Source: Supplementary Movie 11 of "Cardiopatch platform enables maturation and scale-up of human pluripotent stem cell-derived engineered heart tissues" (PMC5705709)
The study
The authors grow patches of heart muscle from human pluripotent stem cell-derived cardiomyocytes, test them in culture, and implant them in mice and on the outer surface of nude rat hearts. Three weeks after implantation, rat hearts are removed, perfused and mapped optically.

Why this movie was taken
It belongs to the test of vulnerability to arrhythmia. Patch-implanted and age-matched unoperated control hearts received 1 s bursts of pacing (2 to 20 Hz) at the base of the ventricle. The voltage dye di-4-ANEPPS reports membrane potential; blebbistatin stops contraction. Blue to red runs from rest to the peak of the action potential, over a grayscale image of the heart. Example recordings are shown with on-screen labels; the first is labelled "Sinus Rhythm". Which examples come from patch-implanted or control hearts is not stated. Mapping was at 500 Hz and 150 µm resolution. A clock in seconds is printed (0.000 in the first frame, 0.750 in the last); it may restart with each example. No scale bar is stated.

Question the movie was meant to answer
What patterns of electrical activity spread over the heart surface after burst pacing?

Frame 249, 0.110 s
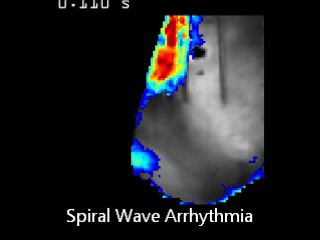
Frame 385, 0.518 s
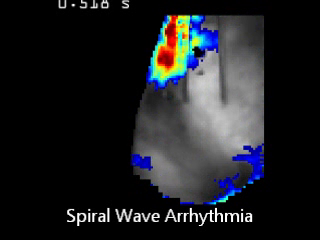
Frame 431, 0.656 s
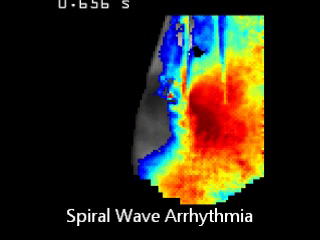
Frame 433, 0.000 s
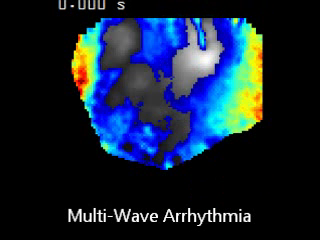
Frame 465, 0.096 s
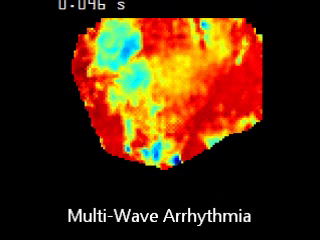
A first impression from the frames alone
The lap-to-lap alternation appears to reverse phase along the circuit (possible spatially discordant cycle-length alternans). Frames and notes: basal intervals run about 91, 113, 93, 113, 87, 113 ms. Base-to-lower-flank travel is about 53-59 ms after short laps and 38 ms after long ones. Adding these gives lower-flank intervals of roughly 95, 111, 95, 107, 93 ms, so the lap that is long at the base is short at the lower flank. In the kymograph, the opposite wall lies between, with weaker alternation (about 96-108 ms by eye) in the same phase as the base. Established knowledge: when conduction slows at short coupling intervals, timing alternation can change size or sign along a path, and steep recovery gradients favour block. Inference: a node lies between the opposite wall and the lower flank, near where the surface return is lost. The notes report the base alternation and the travel times but not this phase reversal.

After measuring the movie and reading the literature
Long-short beat timing flips across one heart
In one recorded rat-heart arrhythmia of seven beats, the time between beats alternates long-short at the base but short-long on the lower flank, with little alternation in between, as a single wave circling a closed loop could produce.

Limits first. This is one episode of seven beats, read from a processed display. The wave's return path is out of view after lap 3, raw 500 Hz data are unavailable, and no other movie shows a comparable event.

In the "Spiral Wave Arrhythmia" clip a wave appears on the basal flank, crosses to the right wall and sweeps over the lower wall to the lower flank; 47-60 ms later the base fires again. The first reader's timing claim holds. All six base intervals alternate (95, 112, 91, 110, 90, 112 ms) and all five usable lower-flank intervals alternate the opposite way (109, 98, 109, 97, 109 ms). The alternation falls from about +20 ms at the base to +12 on the mid right wall, near zero at the centre and apex, and -11 on the lower flank. Two timing methods agree to 1.4 ms and the one sinus interval is nearly uniform. The opposite-phase region is small: 7% of pixels strictly, against 57% in base phase. The border is not fixed in the first interval, and a weak mid-flank patch returns to base phase.

The favoured explanation, at about 60%, is one closed loop with alternating laps. Then a long interval must become a short one within each circuit, so a reversal is expected (inference). In support, base-to-flank delay falls with the preceding base interval (slope -0.89, n = 5), and each of five flank intervals predicts the sign of the next base interval. The return drifts and alternates by 4.6 ms, less than the forward 16 ms. A hidden source is not excluded.

Why the delay changes is untested. The right wall conducts more slowly on short-preceded laps by half-height timing, but laps 5 and 6 overlap by the other method. Flank wave direction is leftward on laps 2, 4, 6 and upward or oblique on 1, 3, 5; flank slowness on lap 2 does not fit. Rough APDs alternate with opposite sign at base and apex, which favours discordant APD alternans, while centre APD is flat. The proposed link to block is not shown.

The source passages read, Fig. 7 and the review file report none of this; Supplementary Fig. 18C could not be opened. The nearest opened paper, PMC5552747, describes nodal lines in alternating spiral waves in cultured heart tissue. What is left as new is one intact-heart example with a lap-dependent flank direction: a new case of a known kind.

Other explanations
1. An alternating source out of view drives base and flank; no visible loop closes. About 25%. For: the return is unseen after lap 3, and the return time drifts from 60 to 47 ms. Against: all 5 flank intervals predict the sign of the next base interval, and a climbing strip is seen before laps 2 and 3.

2. Spatially discordant APD alternans as a driver. About 25%, not exclusive with the loop. For: APD70 at the base is 37, 34, 39 ms on laps 2, 4, 6 and 33, 32 on laps 3, 5; at the apex 27, 35, 31 and 38, 43, the opposite sign. Apex diastolic interval is shorter before laps 2, 4, 6 (70, 61, 59) than before laps 3, 5, 7 (77, 68, 69), which could slow conduction there although the local interval is steady. Low-right tissue is still lit when some laps begin. Against: APD is flat at the centre (36, 35, 34, 31, 30, 35) and does not alternate at low right; lower-flank diastolic interval is not shorter on slow laps (70, 80, 83 vs 61, 70). APDs come from a thresholded, rescaled display with few-ms error, so this is undecided.

3. Slowing with local interval on a fixed path alone. About 10%. Fits the right wall by half-height timing. Against: centre-to-flank delay (11, 15, 18 vs 7, 7 ms) still alternates where the interval does not, and flank direction changes.

4. Display, sampling or colour artefact. Under 5%. Against: two timing definitions agree, scatter is below 1 ms, sinus map is flat.

5. Chance pattern in so few beats. About 5%. Pattern test cannot go below 1 in 10; separation is about 20 ms at the base and 11 ms at the flank against 1-2 ms error.

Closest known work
NEAREST OPENED: PMC5552747 (Horning 2017; passages). Nodal lines of period-2 alternation in free and obstacle-anchored spiral waves, with odd parity of crossings linked to spiral tips. Same: phase reversal of alternation around a rotating wave. Differs: calcium in cultured heart cells over many rotations; here, voltage activation intervals in one intact-heart episode of seven beats.

PMC11458432 (opened): discordant alternans in free and anchored spirals in culture.

PMC9054908 (opened): imposed fixed-delay reentry in mouse hearts, antiphase APD and conduction-time oscillation before termination. Same feedback logic; artificial return limb. Its reference list includes Frame & Simson 1988 (title seen only).

PMC4935945 (opened): simulated alternans and block; cites ring theory.

PMC3390356 (opened): imposed cycle-length oscillation and nodal lines; paced, not reentry.

Kim 2007 (PMC1913880): could not be opened; title and citation only.

LEFT AS NEW: an intact rat-ventricle example in activation intervals, with a change of flank wave direction between laps.

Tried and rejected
Display-sampling artefact: rejected; 12 ms resampling lost some values.

Fixed-threshold timing: gives a larger opposite-phase area (15% vs 9% below -6 ms) because displayed amplitude alternates; half-height used.

Claim that forward conduction past the node is slower in speed on every short-preceded lap: withdrawn; lap 2 does not fit. Only the centre-to-flank delay holds for laps 2-6.

Claim of a single fixed nodal line: narrowed; it is not fixed in interval 1-2 and a mid-flank patch returns to base phase.

Claim that APD evidence is against discordant alternans: withdrawn; it is mixed.

Excluded: lower-flank beat 7; patch below the electrode and wire seams; tissue edge. Multi-wave clip not analysed.

